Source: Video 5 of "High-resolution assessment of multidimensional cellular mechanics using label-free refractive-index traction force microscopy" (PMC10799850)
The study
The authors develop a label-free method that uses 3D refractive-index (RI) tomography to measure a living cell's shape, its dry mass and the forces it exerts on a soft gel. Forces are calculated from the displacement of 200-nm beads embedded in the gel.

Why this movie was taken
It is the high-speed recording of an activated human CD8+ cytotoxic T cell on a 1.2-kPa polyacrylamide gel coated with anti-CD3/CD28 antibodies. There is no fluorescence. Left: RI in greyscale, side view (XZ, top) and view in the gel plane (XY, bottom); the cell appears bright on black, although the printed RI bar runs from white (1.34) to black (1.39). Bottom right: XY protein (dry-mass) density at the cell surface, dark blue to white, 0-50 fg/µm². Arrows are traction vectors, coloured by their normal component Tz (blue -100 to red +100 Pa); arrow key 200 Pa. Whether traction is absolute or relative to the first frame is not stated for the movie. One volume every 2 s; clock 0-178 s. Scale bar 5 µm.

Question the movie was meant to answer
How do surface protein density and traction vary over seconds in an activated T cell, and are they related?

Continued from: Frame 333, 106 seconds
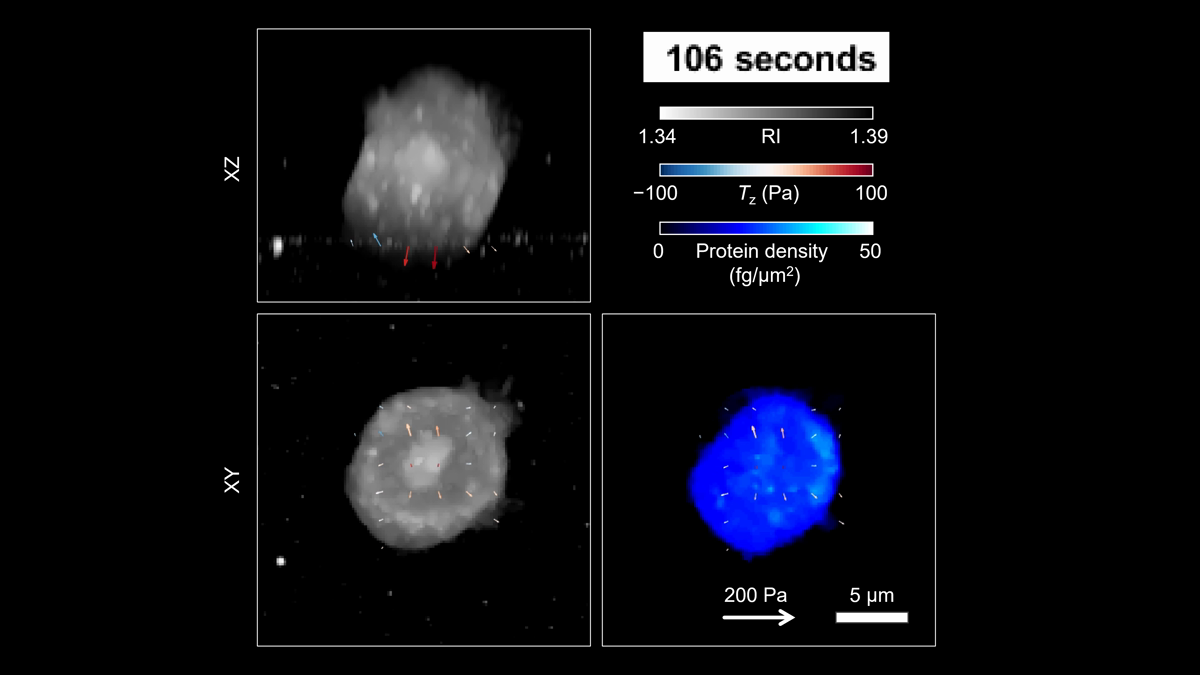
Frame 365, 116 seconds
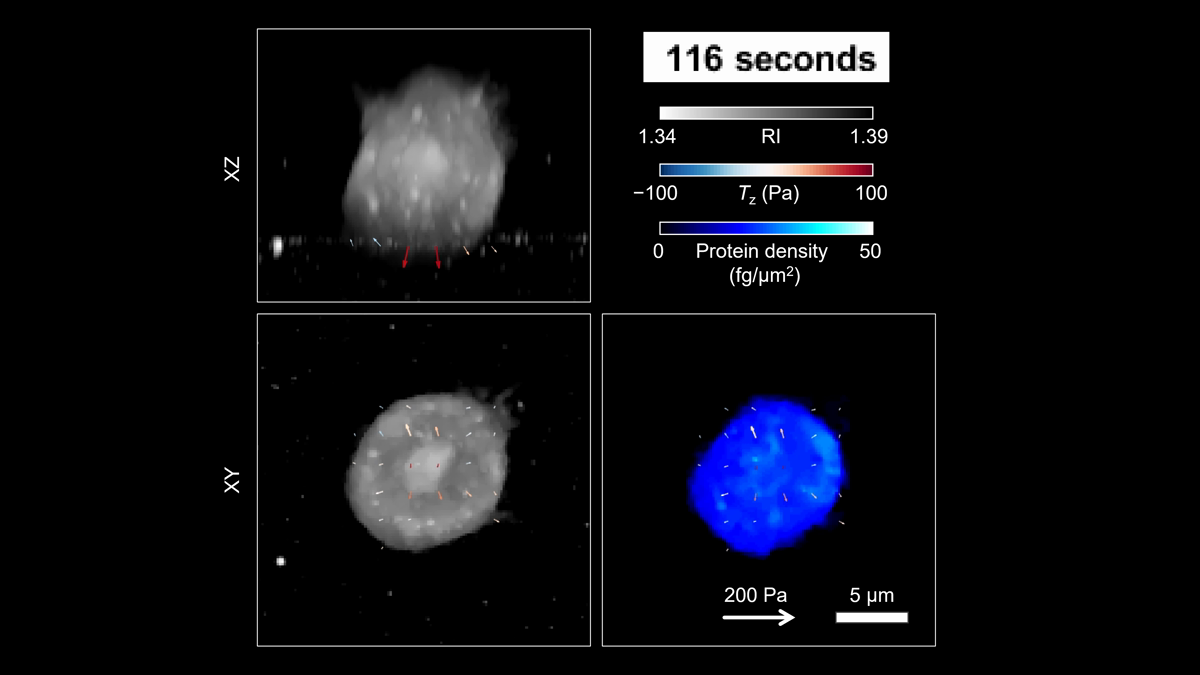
The T cell keeps pressing with its centre without any lasting increase in edge lift, so the two loads remain separate. The central vector that rose at 106 s stays near 60-63 Pa, so that rise was not a single-volume flicker, and its neighbour climbs to about 60 Pa by 116 s. The two are now nearly matched and splay slightly apart, which suggests the push is being shared more evenly. The lifted vector drops at 108-110 s, jumps briefly at 112 s to about 39 Pa, then returns to just under 30 Pa. A single contraction pulling up the rim and pressing down the centre would not readily explain this, unless the balancing load shifts elsewhere in the contact.

Far above the gel, sharp spikes rise on both shoulders of the crown, first on one side around 112 s, then on the other, probably through actin bundling or folds swinging upright. The protein-poor end veil shrinks and the base narrows to about 90 µm². On the rich flank, the small process loses its low, broad base but continues as a thin finger, and other fingers flare nearby around 110 s before thinning.

Protein stays gathered in the crescent on the upper rich flank and small spots form near the centre, without a matching jump in push.

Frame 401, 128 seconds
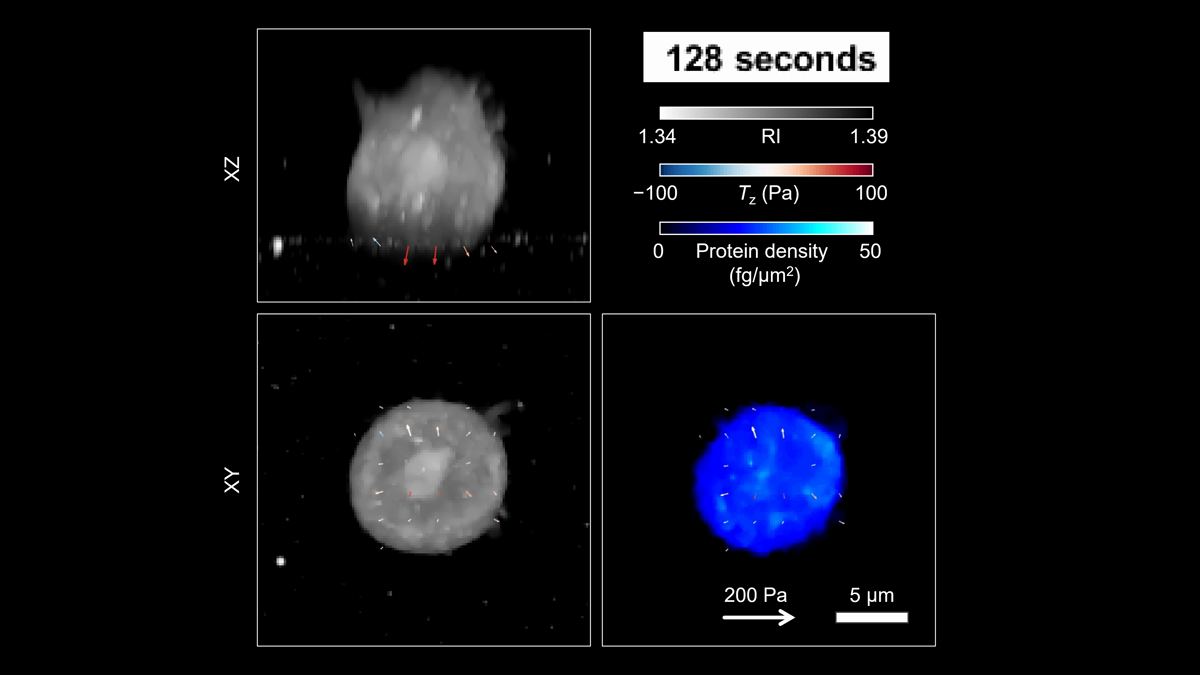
The T cell eases its central push while its edge lift only flickers. Both downward vectors fall gradually from just over 60 Pa at 116-118 s to roughly 50-55 Pa by 124-128 s. The lifted vector inside the rim, near 30 Pa for most of this time, rises to about 39 Pa at 126 s but is back by 128 s, so there is no sustained recovery to set against the falling push. Some load is probably being released or redistributed across the contact.

The body rounds up: its margin draws in about 0.5 µm at one end and on the flank opposite the protein-rich one, and the base narrows to about 89 µm², close to its starting size. Cortical tension could do this, though folds moving out of view could look similar. One shoulder spike becomes a curved horn as the other collapses into a blunt ridge. The end tuft narrows to a single thin process.

The crescent on the rich flank shrinks gradually from about 120 s, roughly as the push declines. Near the centre a compact spot of about 31 fg/µm² forms at 120 s, followed by a streak around 124 s that breaks into spots, while the push keeps falling. Different patches therefore move in opposite directions relative to force, so the link remains loose.

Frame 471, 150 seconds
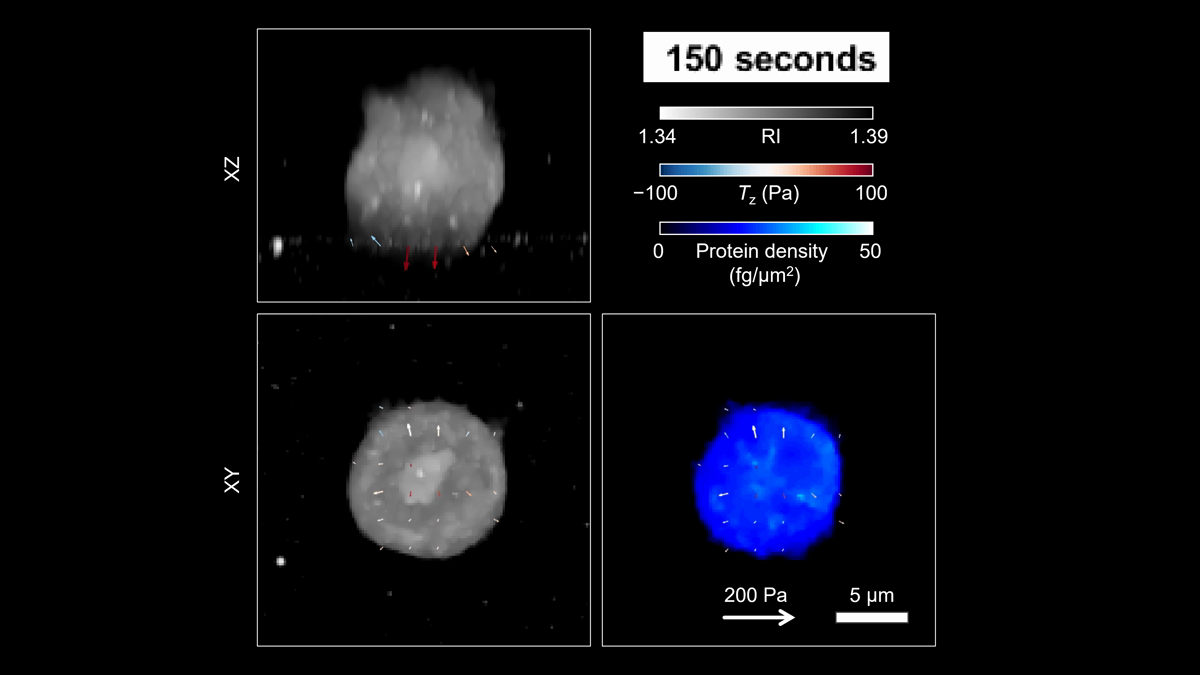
The T cell pushes harder into the gel again while one compact protein spot persists above it. Both central downward vectors climb unsteadily from about 50-55 Pa at 128-132 s to near 60 Pa by 138 s, spike at 142 s, and reach roughly 68 and 62 Pa at 150 s. A small downward vector shows near the middle of the contact from about 142 s. The rim stays lifted with only small flicker, so this rise resembles the one at 66 s: central load increases without clearly stronger edge pulling.

Protein patches behave differently from one another. A spot inboard of the rich flank forms around 130-134 s, is brightest, about 32 fg/µm², at 142-144 s, and is still near 30 fg/µm² at 150 s, so it rises and stays up during the stronger push. Over the same time the crescent on the upper rich flank keeps fading. The match between the spot and force is suggestive, but one rise shared by two fluctuating quantities is not a fixed link.

The horn shortens into a blunt shoulder and the thin end process withdraws. Near the gel, a protein-poor veil spreads about 1 µm beside it by 138-142 s, with short scallops at the opposite end, then both shrink, probably through actin turnover and folding. The base widens again to about 93 µm².

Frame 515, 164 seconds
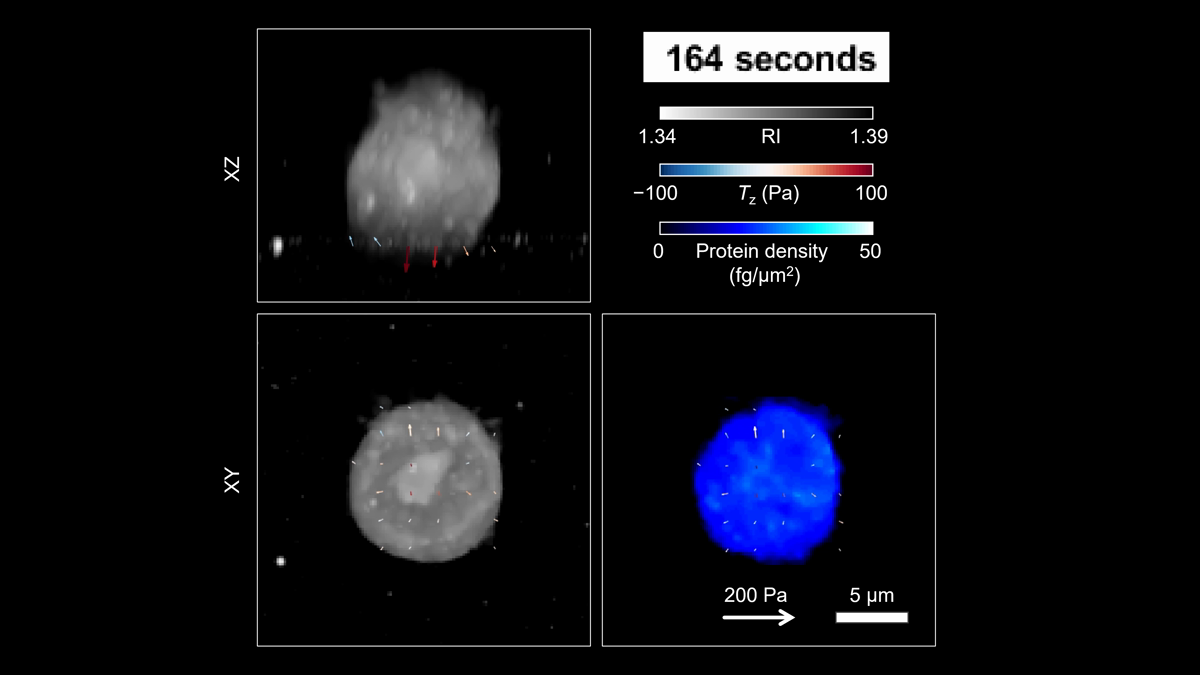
The T cell concentrates its push under one part of its centre. One central vector, about 60-65 Pa for most of the time since 150 s, jumps to about 74 Pa at 164 s, its strongest so far, while its neighbour eases from about 62 to just under 60 Pa. Near the lifted rim, the outermost vector strengthens from under 20 to about 27 Pa as the inner one weakens slightly, so the lift probably shifts outward. Because the two central vectors diverge, this fits load redistribution across the contact better than a whole-cell contraction; the jump is a single volume so far, though larger than the usual flicker of about 3 Pa.

The compact spot by the rich flank stays clear at 152-154 s, near 30 fg/µm², then blurs by 162-164 s with the flank crescent into a more even, patchy distribution. The strongest push so far therefore comes when clustering is low.

The surface keeps turning over, probably through actin assembly and folding. The crown narrows, with a thin shoulder spike sharpening from about 158 s, and one low corner veil withdraws by 156 s. A protein-poor veil then reaches about 1 µm out near the upper rich flank by 162 s, and the base widens to about 96 µm².

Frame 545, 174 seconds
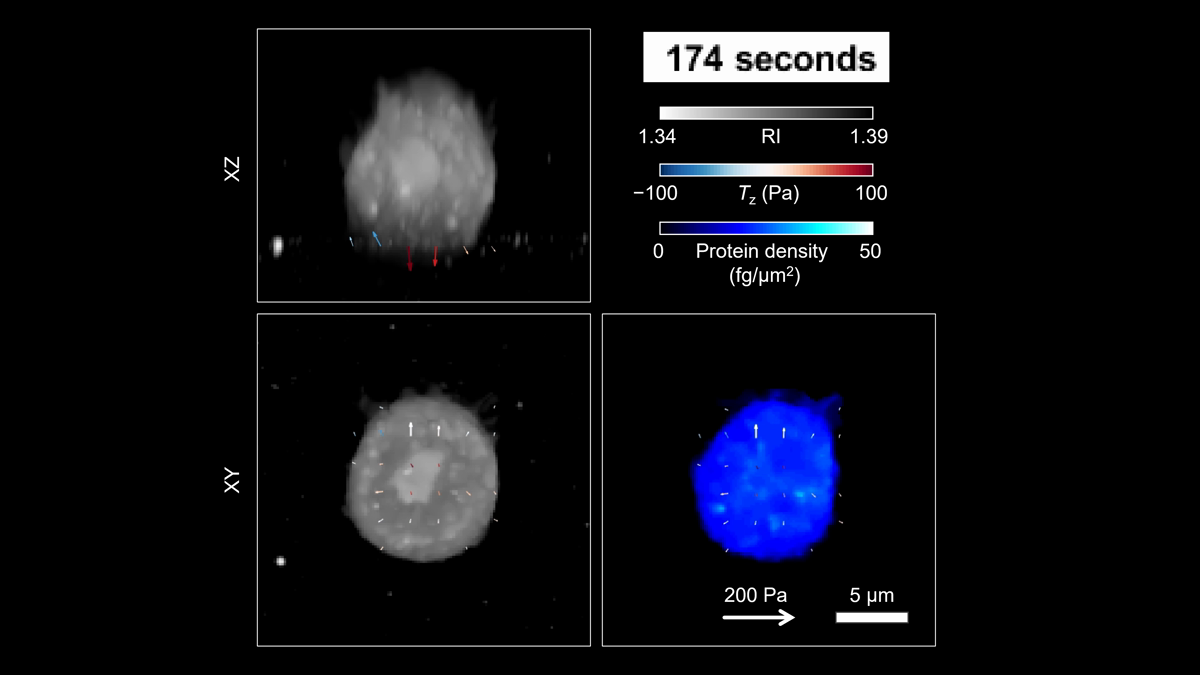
The T cell gathers its surface protein into several compact spots while its central push holds steady, so clustering changes without a matching change in load beneath it. The spot inboard of the rich flank sharpens from about 166-168 s. A second near the opposite flank and a third toward one end are clear by 170 s, and all three remain visible at roughly 26-30 fg/µm². Local folding or dense cytoplasm moving near the gel-facing surface could produce them. The central vectors stay uneven, near 70 and 55-60 Pa, so the stronger push first seen at 164 s has lasted about 10 s and was not a flicker.

The inner lifted vector strengthens, most clearly at 174 s, as the outermost one weakens slightly, reversing the outward shift suggested at 164 s. This follows the spots by several seconds and is too brief to link to them.

The margin between the end veil and the protein-poorer flank straightens inward by about 170 s. Near the upper rich flank, a low, protein-poor process reaches out about 1 µm, mostly after 170 s, and thin folds flare from both sides, probably through actin assembly and folds swinging outward.

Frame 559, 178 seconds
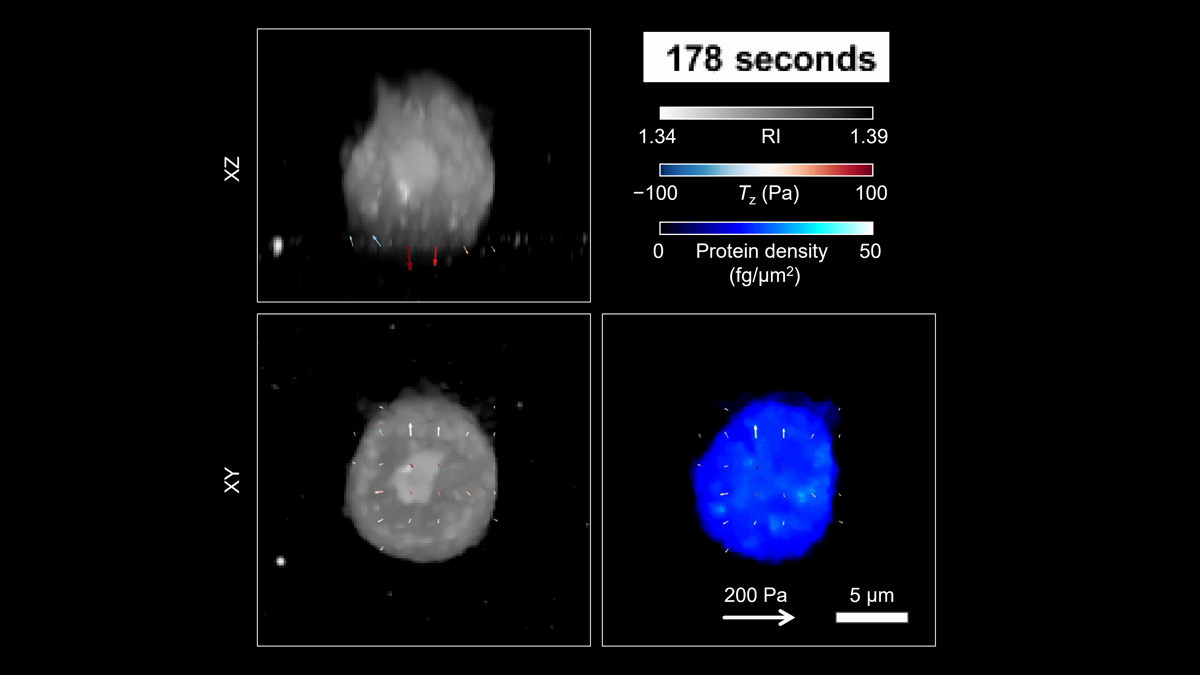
The T cell ends the recording still pressing beneath its centre, while lift moves back toward the outer rim. The inner lifted vector, strong at 174-176 s, weakens and the outermost one strengthens slightly by 178 s, so that shift lasted only a few seconds. The central vectors hold near 70 and 55-60 Pa, which fits minor redistribution at the edge or measurement flicker.

Two of the three protein spots soften slightly, while the one inboard of the rich flank broadens and stays near 30 fg/µm², without a matching change in push. Across the movie, clustering has risen and faded both with and without force changes, and the quick fluctuations of central push and of mapped protein show no correlation above chance, even allowing a lag of up to about 12 s. One cell cannot exclude a slower or whole-cell relation.

The process near the upper rich flank blunts and shortens, probably by actin disassembly or folding back. Inside the cell, a dense punctum below the dense central region becomes more distinct. An organelle may have moved, but without labels it cannot be called a lytic granule, and no secretion can be inferred.

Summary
Anti-CD3/CD28 on the gel engages the T cell's receptor and co-stimulatory pathways. In other work, these drive actin assembly and myosin-based tension at the contact. Here the cell stays tall and rounded, presses its centre into the gel and lifts one side of its rim. By arrow length, the stronger central vector starts near 55 Pa, sags to about 45 Pa at 24-32 s, rises briefly to 60 Pa at 36 s, reaches 63 Pa at 66 s, falls to about 50 Pa at 82 s, and is near 60 Pa at 116 s, when the two vectors match. It eases by 128 s, reaches 68 Pa at 150 s, and is strongest late, about 70-74 Pa from 164 s, while its neighbour eases below 60 Pa. Rim lift flickers partly independently, with jumps of a few seconds at 86-90, 98-100 and 174-176 s and single-volume ones between.

The base, mapped about 2-3 µm above the gel, widens from 86 to 102 µm² by 72 s, draws in to 89 µm² near 126 s and widens again to about 97 µm². Above it, an apical veil sweeps out by 14 s and is a low crown by 54 s, while flank processes come and go, probably through actin turnover and folding. Surface protein repeatedly clusters and disperses, while one flank usually stays richer.

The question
Both quantities vary within seconds: surface protein is mostly 15-25 fg/µm², with spots near 28-32 fg/µm² that last roughly 5-30 s, while the stronger central vector ranges over about 43-74 Pa against a flicker of about 3 Pa between volumes. I find no consistent short-term link. Spots and push rise together loosely at 36, 88-94 and 134-150 s, but the 66-s peak follows a fading spot, push rises at 106 s after spots disperse, and the strongest push begins at 164 s when clustering is low. Once slow trends are removed, central push correlates with no protein measure above chance at zero lag, nor convincingly at lags up to 12 s, whereas the two central vectors clearly fluctuate together (r about 0.6). Total mapped protein and push share a weak slow trend (r about 0.5), too few swings to test in one cell. The unstated traction reference limits what absolute forces mean.

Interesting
First, in-plane vectors point mostly outward throughout, around a central push and a lifted rim. Cytotoxic T cells on soft particles show the same signature: a deep indentation with outward shear, ringed by local pulling of 50-100 Pa (PMC6946705). In the companion recording, the activated cell also mainly pushes, while the resting cell mixes strong upward and downward vectors. This makes indentation a likely reading; confidence is moderate. Detaching the cell for a zero-force reference, then inhibiting Arp2/3 or myosin II, would test it.

Second, the lifted rim lies opposite the protein-rich flank for most of the movie, so mass and load may share a cell-wide polarity even without second-by-second coupling. Confidence is low: one cell, one side view. Comparing both axes across many cells, with the centrosome labelled, would test it.

Third, apical veils and spikes turn over with little matching force change, so the apex may be mechanically insulated from the contact. This does not extend to the protein-poor folds of the base, which lie near the gel; a low process at 54-60 s even appears as the push starts to rise. Confidence is low to moderate. Labelling F-actin while tracking apical and basal protrusion separately with total traction, then disrupting actin locally at each, would test it.

